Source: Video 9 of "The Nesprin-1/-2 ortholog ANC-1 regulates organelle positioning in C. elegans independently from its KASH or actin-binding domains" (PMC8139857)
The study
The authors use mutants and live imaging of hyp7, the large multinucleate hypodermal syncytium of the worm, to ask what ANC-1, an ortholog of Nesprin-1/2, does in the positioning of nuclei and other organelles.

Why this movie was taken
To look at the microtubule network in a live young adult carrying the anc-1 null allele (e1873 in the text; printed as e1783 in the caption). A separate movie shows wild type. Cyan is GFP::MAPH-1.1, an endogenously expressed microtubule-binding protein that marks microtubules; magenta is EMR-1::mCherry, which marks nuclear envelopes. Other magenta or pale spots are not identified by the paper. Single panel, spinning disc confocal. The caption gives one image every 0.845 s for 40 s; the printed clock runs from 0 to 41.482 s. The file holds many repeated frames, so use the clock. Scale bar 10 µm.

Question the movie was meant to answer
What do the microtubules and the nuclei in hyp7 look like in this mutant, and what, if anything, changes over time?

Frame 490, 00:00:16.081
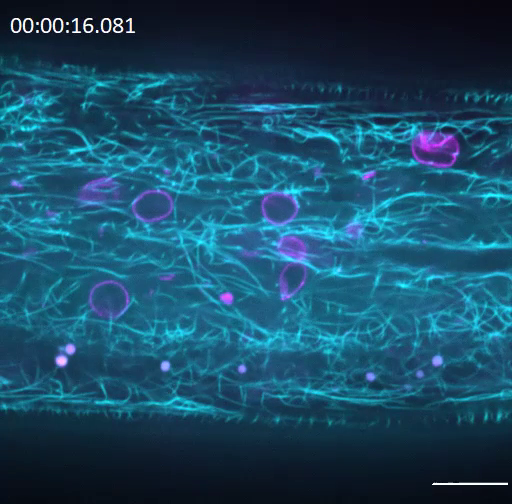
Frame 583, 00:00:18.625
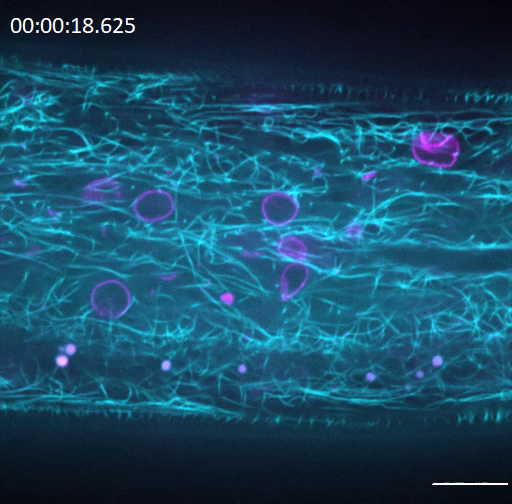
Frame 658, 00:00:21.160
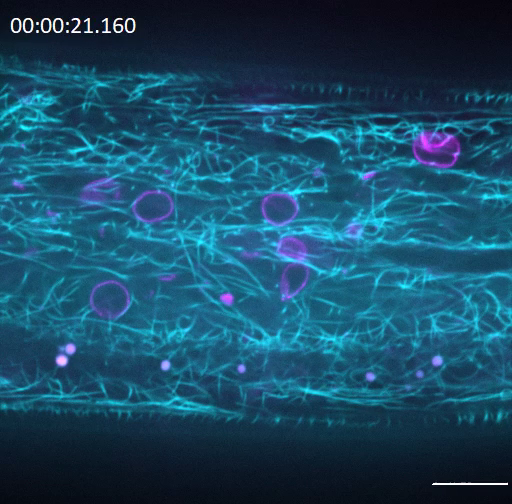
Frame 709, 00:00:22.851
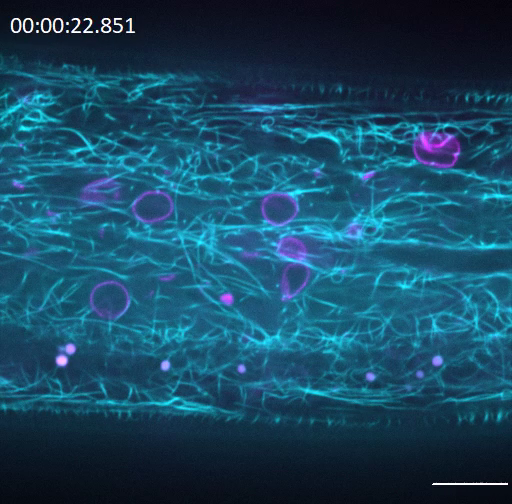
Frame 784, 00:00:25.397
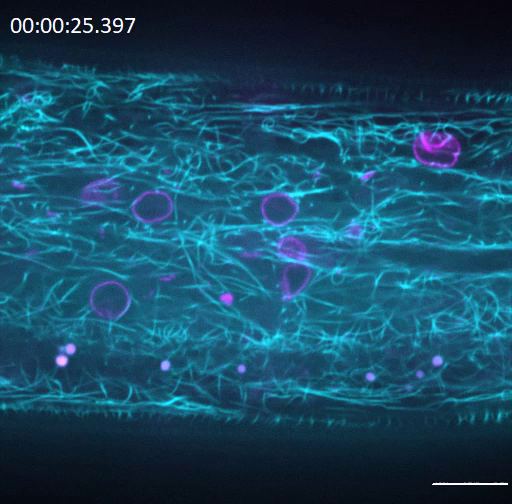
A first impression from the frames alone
One nucleus changes shape progressively while its neighbours keep theirs. Seen: EMR-1 outlines a teardrop with a patch in its point until about 16 s. The patch then thins, the upper part shifts along the body, and the outline is triangular by about 28 s. A second EMR-1 line appears on one flank at about 30 s, and the nucleus is broad and short by 40 s. The oval and round nuclei hold their outlines through the same tissue shifts, so a general focus drift is a poor explanation. Inference: without ANC-1, a nucleus may be deformable by local filaments, may be unfolding, or may be rolling through the optical section. A fold opening into the main interior would add apparent area without adding envelope.

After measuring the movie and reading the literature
One folded nucleus changes outline within seconds
In a worm lacking the anchoring protein ANC-1, one tapered nucleus goes from teardrop to triangle to a broad notched outline within about 25 seconds while four measured neighbours hardly change, but a single optical slice cannot tell whether it unfolded or simply turned.

What cannot be tested comes first. There is one optical plane, no volume and no chromatin marker, so neither the 3D shape nor the cause of the change is known.

What is seen is firm. One tapered nucleus, 1 of 5 measured throughout, changes outline. For 16 s it is a teardrop with a diffuse EMR-1 wedge at lower left, the look of an obliquely cut envelope. Both walls then shift right together by under a micrometre. By about 27 s the section is triangular and the wedge has become two lines. The outer moves left; the inner stands inside as a partition, retreats downward, and by 41 s the pocket is continuous with the main interior in this plane. Width grows from 3.0 to 3.9 µm.

First-to-last outline overlap is 0.75, against 0.94-0.96 for three round or oval nuclei and 0.92 for the touching partner. A sixth, folded nucleus was not measurable throughout, and its inner folds move by eye. So "neighbours keep theirs" is shown for four.

Field-wide focus drift is rejected: microtubules to the left keep their pattern while those right and below lose it. The same result shows that nucleus and adjacent cytoplasm changed together, which fits a local roll or axial shift as well as deformation. Summed EMR-1 in the section rose 29% relative to three neighbours, favouring envelope entering the section; normalised to its own rim it did not rise, so this is moderate evidence.

A microtubule bundle brightens along the lower-right flank from about 30 s. The wall moves outward there and the nucleus began shifting earlier, both against pushing; the gap narrowed by a few pixels at 18-28 s, weakly for contact.

In wild-type Video 8, 0 of 7 nuclei change (0.95-0.97). In anc-1 null Video 10, ten score 0.72-0.92, one of them as low as this nucleus, though all drift or touch. The fold sequence recurs in neither. With one animal per movie, the genotype difference is only suggestive.

My reading: an already creased nucleus turns, shifts or partly unfolds through the slice. The first reader's rolling and unfolding alternatives both stand; deformation by local filaments is weakest.

The paper already reports live shape changes in anc-1 mutants, plots reduced circularity and solidity, and pictures notched, folded nuclei. Only this event's time course is undescribed. Envelope stored in folds is an established idea in mammalian cells. This is a good illustration of a reported phenomenon, of modest interest until imaged in 3D.

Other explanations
1. Global focus or stage drift: below 5%. Three whole outlines keep 0.94-0.96 and left-hand microtubules stay in register.
2. Rolling or local axial displacement of a creased nucleus: about 50%, not excluded.
3. True unfolding or deformation: about 25%, not excluded; needs 3D imaging.
4. Microtubules pushing it: about 8%. A bundle brightens on the lower-right flank (contrast mostly 10-20 before 28 s, 39-93 after 30 s), but the wall there moves outward (11 to 14 px) and the nucleus was shifting by 16-18 s. The measured gap did narrow, from 9-10 to 5-6 px at 18-28 s, then 7 px; the early green peak is faint, so this narrowing is weak evidence for contact. Pulling at the tip is untested.
5. Two overlapping nuclei or a second small nucleus entering the section: about 12%. Pocket and lumen look continuous by 41 s, but the EMR-1 rise would fit this rival too.
6. Bleaching, compression or repeats: cannot move walls; early images are blockier.

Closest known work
Nearest: PMC8139857 (source, opened in passages): same mutant and tissue; reports live shape change and quantifies static misshaping. What is left as new is only the time course of one nucleus whose fold line becomes internal and retreats, without identified cause.
PMC8139855 (opened): commentary; misshaped organelles, spherical wild-type nuclei.
PMC10308086 (opened): excess lamina area stored in folds permits many shapes at constant volume and area; same idea, cultured mammalian cells.
PMC10085788 (opened): long-lived hypodermal nuclear blebs in C. elegans imaged every 30 min; different structure and timescale.
PMC10484454 (opened): lmn-1 variants with blebbed hypodermal nuclei; static.
PMC11212868 (opened): microtubule forces damage Lmna-mutant cardiomyocyte nuclei; bears on the pushing rival.
PMC13224763 (opened): review noting ANC-1 influences cytoplasmic mechanics; its cited PMC12422203 was unavailable.

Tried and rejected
First segmentation of the tapered nucleus used a wrong seed and was discarded, redone in a check. Two Video 10 seeds (q, t) missed their nuclei. Upper-right nucleus outline measure failed at the first frame. Field-wide focus drift tested and rejected. Interior-to-rim haze as a focus readout was uninformative. Bundle-pushes-nucleus tested by flank kymograph: direction and timing against, gap narrowing weakly for. Constant-envelope test: EMR-1 normalised to the nucleus's own rim stayed near constant or fell (636 to 585), but normalised to three neighbours rose 29%; the first is confounded by the changing rim brightness, so the two do not agree cleanly. Tip-spot tracking jumped late and supports no claim.

